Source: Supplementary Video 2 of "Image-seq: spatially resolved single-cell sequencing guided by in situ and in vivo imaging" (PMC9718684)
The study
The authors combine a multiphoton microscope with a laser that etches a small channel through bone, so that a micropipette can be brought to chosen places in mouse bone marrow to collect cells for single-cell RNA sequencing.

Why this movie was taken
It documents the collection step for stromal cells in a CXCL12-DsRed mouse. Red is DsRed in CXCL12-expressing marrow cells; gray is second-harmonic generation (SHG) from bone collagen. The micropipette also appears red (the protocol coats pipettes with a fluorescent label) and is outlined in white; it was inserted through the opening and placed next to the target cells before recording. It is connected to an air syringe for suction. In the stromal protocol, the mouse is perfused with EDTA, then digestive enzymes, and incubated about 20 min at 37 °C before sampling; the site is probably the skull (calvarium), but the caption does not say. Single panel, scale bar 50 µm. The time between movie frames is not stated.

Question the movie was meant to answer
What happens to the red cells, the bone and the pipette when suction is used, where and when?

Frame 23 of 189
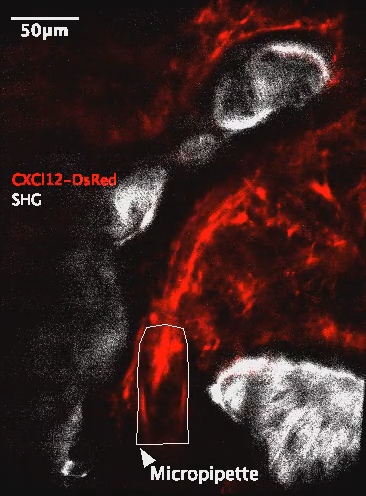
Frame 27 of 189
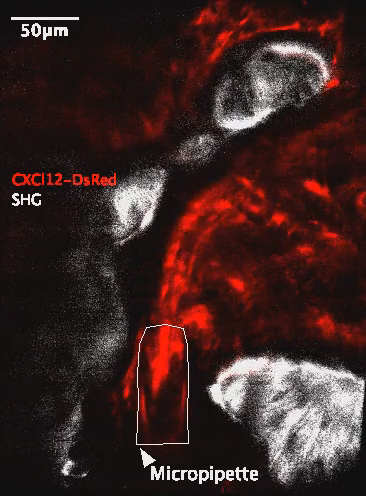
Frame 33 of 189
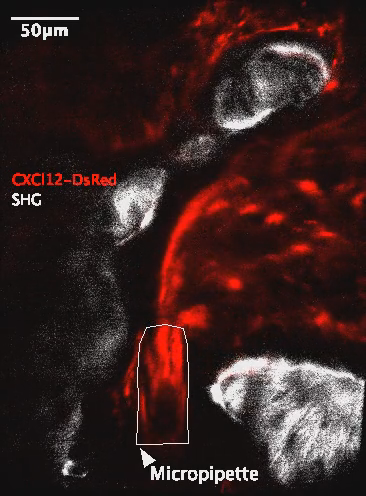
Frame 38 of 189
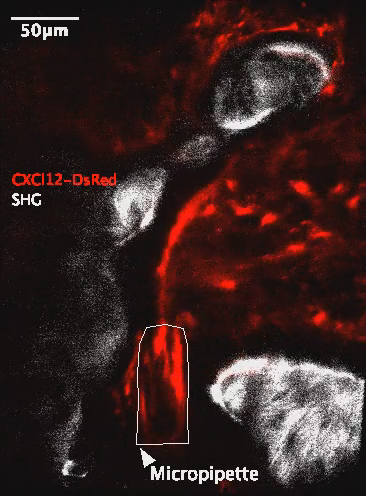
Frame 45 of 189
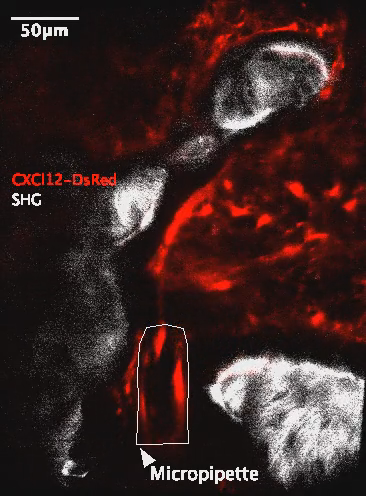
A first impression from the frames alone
Stroma still moves as a connected sheet after EDTA and enzymes. Cells far from the mouth shift in the same episodes as the cord, and elongated stroma converges on the cord and then on strands reaching the mouth. EDTA should weaken cadherin contacts and the enzymes should cut matrix, so coupling over this distance is not expected if cells are fully loosened. What carries the load is inferred: residual matrix, entangled processes, or pressure through packed unlabelled cells. For spatial sequencing, the tissue at the mouth may have come from well outside the nominal site.

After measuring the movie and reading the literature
Marrow far from the pipette shifts together
In one movie of enzyme-treated bone marrow, all 15 reliably tracked spots more than 100 micrometres from a sucking pipette slid the same way by 7 to 20 micrometres, but whether surviving cell connections or simple suction flow in a narrow bone cavity moved them was not tested.

Marrow far from the pipette really does move. Between frames 20 and 46, 19 of 23 red landmarks could be tracked reliably, and all 15 lying more than 100 µm from the mouth shifted by 7-20 µm, with no fall-off with distance. Bone stays fixed, and the same tracker finds no movement before suction. This is one movie of one site.

What carries the motion was not tested. That needs beads or another fluid tracer, an undigested twin, or distant stroma marked and found in the sample; none is available. Only stroma is red, so its share cannot be separated from packed blood cells or pressure.

Details of the first reading change. Distant motion begins near frame 22, not 15. Landmarks slide left in parallel, about 40° off the mouth direction, so they do not converge on it. The movie averages about eight frames, so double cords and much of the stretching are blending; sharp strands at the mouth in frames 82-92 are real.

Evidence points both ways. For a soft cohesive block: strands stay stretched while nearly still, and uniform translation fits better than a sink. Against: a single smooth deformation explains only 45% of the variation, a separate cavity also moved 4.9 µm, and the bone channel alone could give even flow. After the lumen empties, 7 of 7 tracked landmarks retreat from the mouth between frames 104 and 160, but by 1 to 38 µm, and two exceed any inward shift. That is not a simple spring-back, and backflow or depth motion could contribute. Red also rises to 158% at 160-220 µm.

In undigested tibia marrow, 29 of 43 points beyond 70 µm shift away and then 32 of 46 shift back, by about 2-2.5 µm, with bone still. So coordinated movement can occur without enzymes, but it is smaller and some points differ; with another bone, label and suction it cannot show what digestion did. Video 1 was not testable.

Residual cohesion would not be surprising. Methods state 5 µM EDTA, the protocol 5 mM. Gomariz and colleagues, the nearest paper opened, found collagenase leaves 95.9% of these stromal cells uncounted and proposed that their networks resist digestion. Intact marrow is a soft solid. Figure 2e already outlines the large cleared area, and the text concedes that bigger samples lower resolution. What remains new is a measured distant shift; whether distant stroma entered the sample was not shown. Modest interest.

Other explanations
1. Bulk plug flow or pressure-driven shift of loosened cells between bone walls, about 35%. For: parallel motion at even speed needs no ties in a channel; the separate cavity moved 4.9 µm; all-cell GFP marrow moves in Video 3. The later retreat could be syringe backflow. Against: strands held while nearly still and a coherent cleft edge. 
2. Stroma alone carries the load, about 10%. For: cord and strands. Against: only stroma is labelled, so it is not separable from unlabelled cells. 
3. Stage drift: excluded for in-plane motion (fixed bone; null 0.0 µm). 
4. Frame blending: real for streaks and double cords; cannot make the shift between the settled frames. 
5. Out-of-plane motion: not excluded; may explain part of the red loss, the 158% rise at 160-220 µm and part of the retreat.

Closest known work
Nearest, PMC6023894 (opened), Gomariz 2018: marrow CXCL12 stromal cells form continuous networks along matrix; after 45 min collagenase, cytometry misses 95.9% of them, and the authors suggest networks 'likely resistant to digestion and extraction'. Same: incomplete release of networked stroma. Differs: no live suction or displacement. What is left as new: a measured shift of 7-20 µm beyond 100 µm in one digested site. 
PMC12422286 (opened): intact mouse femur marrow is a soft solid, 7-15 kPa. Differs: undigested, no aspiration. 
PMC10045894 (abstract only): spheroids in pipettes as viscoelastic bodies. 
PMC9718684 (source, opened): cleared area shown, motion not analysed.

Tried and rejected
Drift: rejected. Distant motion from frame 15: rejected. Convergence on the mouth in frames 20-46: rejected. Clean elastic sheet (affine R² 0.45): not supported. Elastic return to starting positions: not shown; retreat uneven and up to 38 µm. Radial sink: poorer fit, weakened by bone geometry. Video 3 dense flow: 40-70 µm zone inconsistent, so replaced by counted tracking; in a quiet stretch (kept frames 260-320) 52 of 61 points stay within 1 µm. Video 1: 55 of 57 points within 1 µm in a stretch after the target cell was taken, later 20 toward and 22 away with no net direction; suction itself not trackable. Frames 50-84: tracking fails (5 of 22). Lags shorter than about 8 frames: not resolvable. Entry of distant cells into the pipette: not shown.

